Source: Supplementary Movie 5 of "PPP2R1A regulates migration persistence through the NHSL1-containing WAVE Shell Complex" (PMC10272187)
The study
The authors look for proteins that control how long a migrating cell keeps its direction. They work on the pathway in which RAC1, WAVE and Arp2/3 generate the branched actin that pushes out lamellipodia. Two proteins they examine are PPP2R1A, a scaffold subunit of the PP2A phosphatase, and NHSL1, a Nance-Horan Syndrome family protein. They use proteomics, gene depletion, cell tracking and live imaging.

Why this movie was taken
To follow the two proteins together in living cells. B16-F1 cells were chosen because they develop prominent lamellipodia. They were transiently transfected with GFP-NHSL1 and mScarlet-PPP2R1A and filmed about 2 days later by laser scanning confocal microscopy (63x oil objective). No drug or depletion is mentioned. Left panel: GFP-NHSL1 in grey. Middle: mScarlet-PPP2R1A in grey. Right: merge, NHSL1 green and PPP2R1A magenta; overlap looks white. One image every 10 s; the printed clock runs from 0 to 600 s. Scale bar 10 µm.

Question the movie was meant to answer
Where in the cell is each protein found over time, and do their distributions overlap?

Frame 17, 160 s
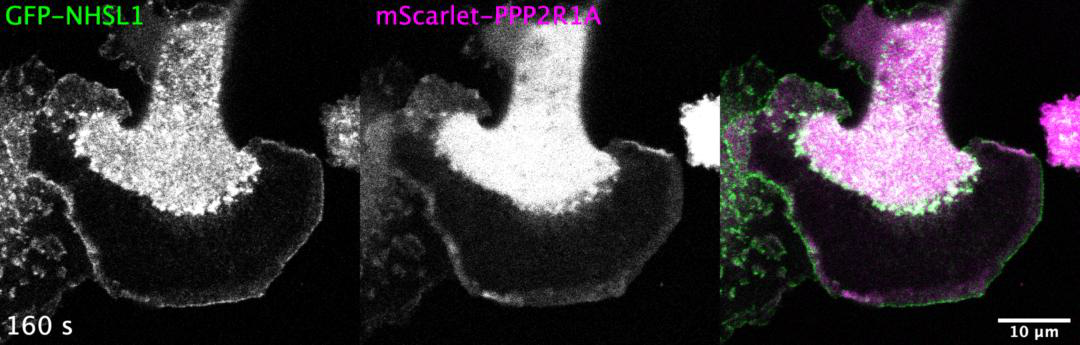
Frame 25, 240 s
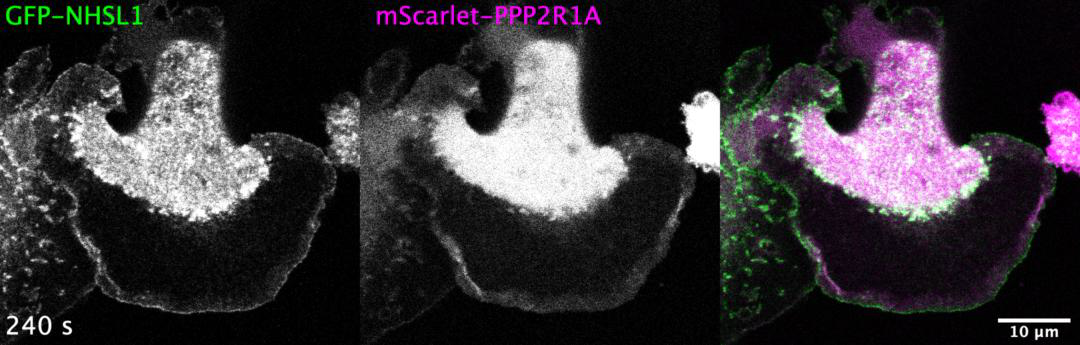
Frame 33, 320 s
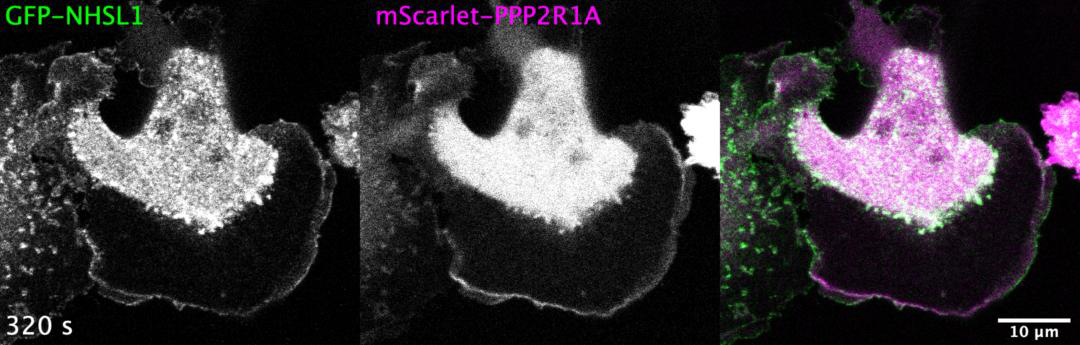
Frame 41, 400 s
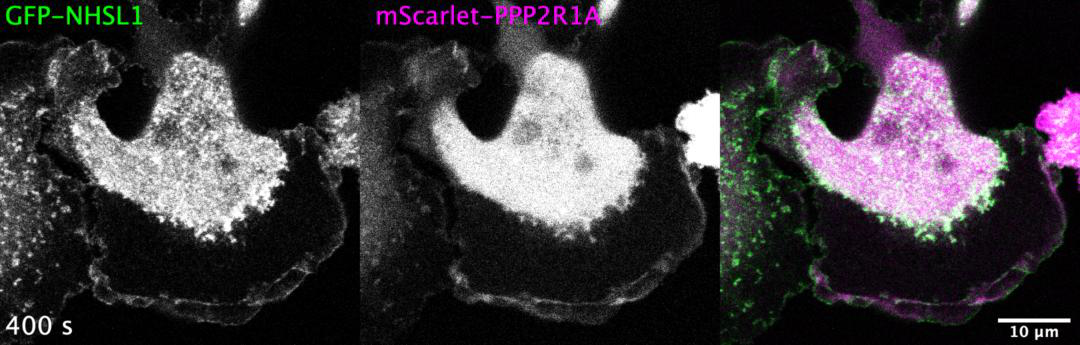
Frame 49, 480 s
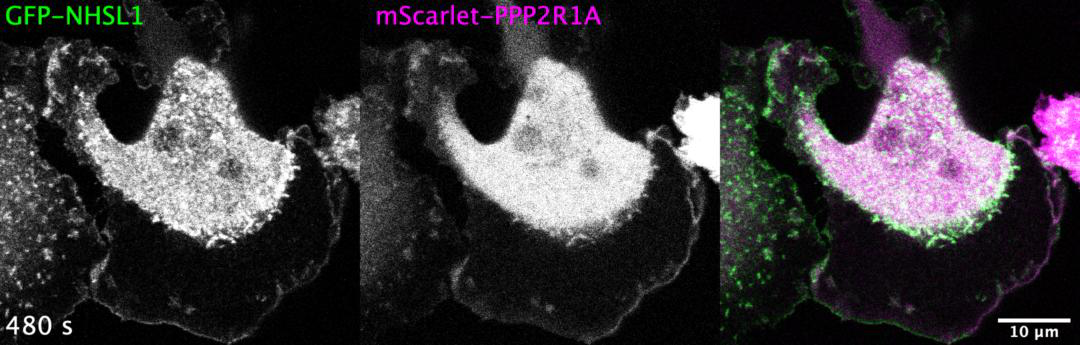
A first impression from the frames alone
PPP2R1A switches from a soft band to a sharp line where the edge stalls or retracts, while NHSL1 lines the rim in both states. Seen: on advancing edges PPP2R1A lies as a diffuse band just behind a thin NHSL1 rim. On failing edges (front beside the neighbour 120-200 s, rear corner 150-180 s, whole front 290-370 s, lower flank and front 480-545 s) it condenses into a narrow bright line that coincides with NHSL1. The background predicts co-presence at the lamellipodium, not a dependence on edge state. Inference: PPP2R1A could join NHSL1 when protrusion is switched off or reset, or a cytosolic protein could simply fill a thickened, upfolded edge. The repeats come from one cell and are not independent cells.

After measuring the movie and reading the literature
A phosphatase subunit's band sharpens when edges retract
In one filmed cell, the broad band of the protein PPP2R1A behind the crawling front narrowed to a thin line in 6 of 7 pull-backs of the edge, while its supposed partner NHSL1 never became stronger there; a second cell shows branched-actin machinery narrowing along with it, which suggests the sheet is folding or compacting rather than PPP2R1A joining NHSL1, although the decisive control was not filmed.

Not tested, and not testable on these files: whether PPP2R1A exceeds cell thickness in the line. No volume marker, membrane dye or z-stack was found, so any mechanism below is inference.

A lamellipodium is a thin sheet pushed out by branched actin. In this B16-F1 cell NHSL1 marks its tip and PPP2R1A lies as a soft band about 1.5 µm wide behind it. The first reader saw the band become a sharp line on stalled or retracting edges.

Seen: in 6 of 7 retraction episodes in this one cell the PPP2R1A band narrows to 0.49-0.70 of its earlier width, beyond a time-rolled control; the seventh (0.80) does not. Pooled, width follows edge velocity (rho +0.31). Brightening is less general: 4 of 7. Total PPP2R1A rises in two episodes, is nearly flat in two and falls in three.

The NHSL1 half is overstated. NHSL1 lies on the line but falls by over 20% in 4 of 7 episodes, is steady in 3, and rises in none. After the front collapses, a new NHSL1-rimmed sheet grows out beyond the line, which stays behind as an inner ridge.

Comparison: in Movie 6, a second cell, PPP2R1A narrows in 4 of 5 episodes. ARPC1B, part of the actin-branching machine, varies with it (width rho 0.72), and their ratio does not depend on edge velocity (rho -0.04), unlike PPP2R1A to NHSL1 (-0.38). Against a simple passive sweep, PPP2R1A brightened beyond control in only 2 of 5, and rose more than ARPC1B in 3 of 5. Thickening alone should also brighten NHSL1, so NHSL1 loss has to be added.

Most likely (about 70%) the sheet compacts or lifts into a ruffle and carries PPP2R1A with it. Retention on the collapsing network (about 17%) is not excluded. PPP2R1A joining NHSL1 (about 8%) is poorly supported, though the two episodes with rising PPP2R1A and steady NHSL1 do not exclude it.

The paper's text, as far as I read it, does not describe this, but its Fig. 4a kymograph shows rearward PPP2R1A streaks at stalls, and Fig. 4c a matching one with ARPC1B. Its line scans are not sorted by edge motion, and its Fig. 10 model has no retraction state. Other proteins are known at retracting edges: Rap2 (PMC12752515) and IQGAP1 in B16 cells (PMC5730206). What remains new is the measurement by edge state in two cells, only one of which has NHSL1. A practical lesson, by inference: score PPP2R1A-NHSL1 overlap separately on advancing and retracting edges.

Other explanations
1. PPP2R1A joins NHSL1 when protrusion is switched off: about 8%. For: they coincide in the line. Against: NHSL1 rises in 0 of 7 episodes and falls >20% in 4; their peaks correlate only 0.19; ARPC1B narrows too. Coincidence is expected when a 1.5 µm band shrinks to 0.7 µm beside the rim. Recruitment to a constant NHSL1 pool is not excluded in the three episodes where NHSL1 held steady, two of which are those with rising PPP2R1A.
2. PPP2R1A retained on or recruited to the compacting branched network, beyond volume: about 17%. For: total up in 2 of 7; larger rise than ARPC1B in 3 of 5. Against: ratio to ARPC1B flat with velocity; no volume marker, so not separable from the main explanation.
3. Display scaling, bleaching, saturation, mis-registration or edge-threshold artefact: about 5% together. Against: both states coexist in single frames, registration exact, lines unsaturated, and six of seven width changes exceed the time-rolled control.

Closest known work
Nearest: PMC10272187 (source; opened). Same cell, same band-and-rim distribution, and a kymograph that displays the streaks. Left as new: the count and measurement by edge state (narrowing 6 of 7; NHSL1 rising in 0 of 7).
PMC12752515 (opened, keyword passages): Rap2 recruited to retracting lamellipodial ruffles in MDA-MB-231; same phase, other protein, with a mechanism.
PMC5730206 (opened, keyword passages): IQGAP1 at retracting edges of B16 melanoma cells, separate from WAVE2 and Arp3; here NHSL1 and, in Movie 6, ARPC1B are still in the line.
PMC8478917 (opened, keyword passages): NHSL1 at protruding B16-F1 lamellipodia lowers their stability; passages read give no NHSL1 intensity by edge state and no PPP2R1A.
PMC11507850 (not opened): review of membrane ruffles.
My searches found no other paper on PPP2R1A at retracting edges; they match titles and abstracts only.

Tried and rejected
Rejected: bleaching or brightness scaling (both states in one frame); chance dependence on velocity for width and peak; constant NHSL1. Came out against my first reading: conserved total PPP2R1A (2 of 7 near flat, 2 up, 3 down); brightening as a general rule (4 of 7 in Movie 5, 2 of 5 in Movie 6); equal fold rise of PPP2R1A and ARPC1B (PPP2R1A larger in 3 of 5). The 290-310 s episode neither narrows beyond control nor brightens. The 120-160 s corner episode lies near the bright debris and is weaker evidence. Movie 8 was withdrawn as a repeat because its lines were not tied to edge motion.

